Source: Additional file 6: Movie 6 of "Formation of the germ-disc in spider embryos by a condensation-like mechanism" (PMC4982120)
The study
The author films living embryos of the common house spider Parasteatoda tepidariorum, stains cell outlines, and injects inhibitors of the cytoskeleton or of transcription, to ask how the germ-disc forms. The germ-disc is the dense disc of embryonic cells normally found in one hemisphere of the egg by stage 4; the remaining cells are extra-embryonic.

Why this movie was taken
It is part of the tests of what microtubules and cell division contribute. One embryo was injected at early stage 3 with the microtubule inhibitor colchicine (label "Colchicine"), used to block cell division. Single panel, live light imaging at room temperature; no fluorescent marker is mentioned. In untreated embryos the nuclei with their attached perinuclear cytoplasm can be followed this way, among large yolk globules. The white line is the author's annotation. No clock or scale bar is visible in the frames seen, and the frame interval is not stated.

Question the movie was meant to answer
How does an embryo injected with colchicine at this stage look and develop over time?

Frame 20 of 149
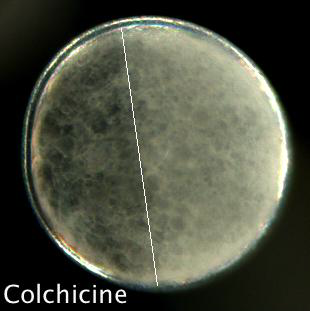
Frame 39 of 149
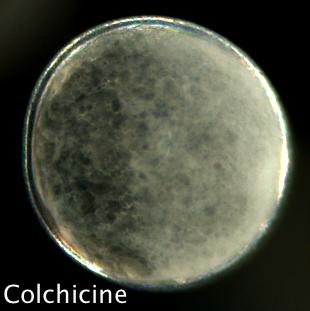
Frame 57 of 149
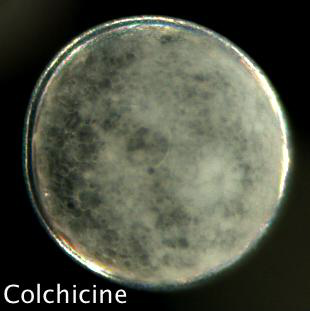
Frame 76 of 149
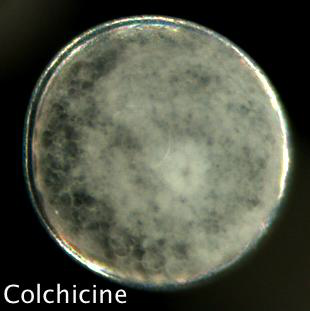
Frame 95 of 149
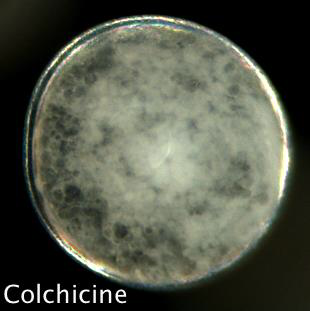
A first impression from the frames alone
A transient bright rosette with a dark central spot and hints of radial streaks, like a primary thickening. Seen: a diffuse bright patch rounds up, shows a dark dot at its centre by about frames 64 to 77 with faint spoke-like dark lines between paler sectors, then loses the dot and spokes by about 85 to 89. Known: the normal disc centre forms a primary thickening where a small cell cluster ingresses. Inference: the centre may be specified and begin to ingress or constrict without microtubules, then fail or be covered. The radial pattern fits cells wedged around a point somewhat better than a random clump, but yolk trapped under cytoplasm could look the same.

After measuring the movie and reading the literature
Treated embryo's germ-disc centre shows dark dot
In one spider embryo given a microtubule poison, the germ-disc centre still forms its usual bright spot, and a dark dot inside it may be the normal central dimple, though depth was never imaged.

What decides the mechanism was not imaged: depth, cell outlines at the spot, and whether microtubules were gone. This is one colchicine embryo, in surface light.

The bright patch is real. It comes round from the right limb at about frames 43-46, opposite the yolk-rich crescent. A dark dot lies inside it, measurable from about frame 50, sharpest at 74-76, and gone by about 102-108, later than the reader's 85-89. The spokes do not survive measurement: in 9 of 9 frames their strength is ordinary for this embryo's texture, although that test had no positive control.

The dot is less special than it looks. The face is full of dark yolk dots, some with stronger contrast, and 13 of 49 others can be followed as long. What sets this one apart is its place: its surround is brighter than that of 99% of other dots in 9 of 9 frames. The movement toward the middle is mostly a shift of the whole surface, since ten other landmarks moved the same way.

The likely identity comes from normal embryos. A bright thickening appears in 4 of 4 untreated or control embryos viewed. In Movie 2 it has a dark centre that is strong at frame 66 and filled by 78; in Movies 1 and 3 no such dot was seen. The source paper describes a pore-like indentation of cone-shaped cells there (Fig. S1e), and later papers describe an indentation or apically constricted blastopore.

The source paper already marks this thickening in a colchicine embryo (Fig. 3f) and reports that the disc forms and then degenerates. No pore is visible in that panel. What remains as new is narrow: a dark dot, probably the pore, in one filmed colchicine embryo.

Two inferences of the reader fail. The drug was given at early stage 3, when the central cluster is already gathering, so specification without microtubules is not shown. And the dot's disappearance matches the untreated embryo, so it does not show failure. No compact cumulus is seen leaving afterwards, but the embryo is dying.

I give about 95% to the patch being the primary thickening and about 65% to the dot being its pore; trapped yolk is the main rival (about 30%). Optical sections of membrane-stained colchicine embryos, with a tubulin stain, would settle it.

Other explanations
1. Yolk globule trapped in or under the bright cytoplasm. For: many similar dots, 13 of 49 as long-lived, and no measurable radial pattern. Against: it lies within the brightest patch and resembles the pore in Movie 2. About 30%.

2. Lamp glare. For: a fixed curved glare lies near the embryo centre. Against: patch and dot move with surface landmarks while the glare stays. Under 3% for frames 50-85; brightness after about 102 may be partly glare.

3. Random drug-induced clump. For: the later embryo is clumpy. Against: single, polar, and a thickening is marked in another colchicine embryo. About 3%.

4. Real pore, but aborted ingression. Cannot be separated from normal filling. No compact spot leaves the centre by frame 149, unlike the cumulus of Movie 2, but the embryo is dying.

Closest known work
Nearest: PMC4982120 (source, opened). Same: primary thickening present under colchicine (Fig. 3f), and a pore in untreated embryos. Left as new: only the dark dot inside the thickening of 1 colchicine embryo and its time course.

PMC5574703 (passages opened): normal embryos, cluster ingresses and makes an indentation, Pt-Ets4 positive; no drug.

PMC9535882 (passages opened): normal embryos, a few polar cells apically constrict to form the blastopore; no drug.

PMC4618530 (passages opened): lists a pit in Parasteatoda and warns that a pit suggests but does not prove internalization.

PMC7082966 (opened): nothing relevant found. Searches on colchicine or nocodazole in spider embryos gave no other study on this point.

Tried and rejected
First script failed on an import. A bright-patch finder locked onto the limb; its main-movie spot numbers were discarded. Phase-correlation tracking gave uneven shifts, replaced by template matching. The octant detector picked the dot first in only 2 of 24 frames and found the Movie 2 pit only weakly. Persistence as evidence: rejected, 13 of 49 other dots last as long. Radial spokes: rejected as no stronger than chance; this test had no positive control, so weak spokes are not excluded. Centring distance: kept only with its bias stated. Vanishing of the dot as failed ingression: rejected, the untreated dot also fills.

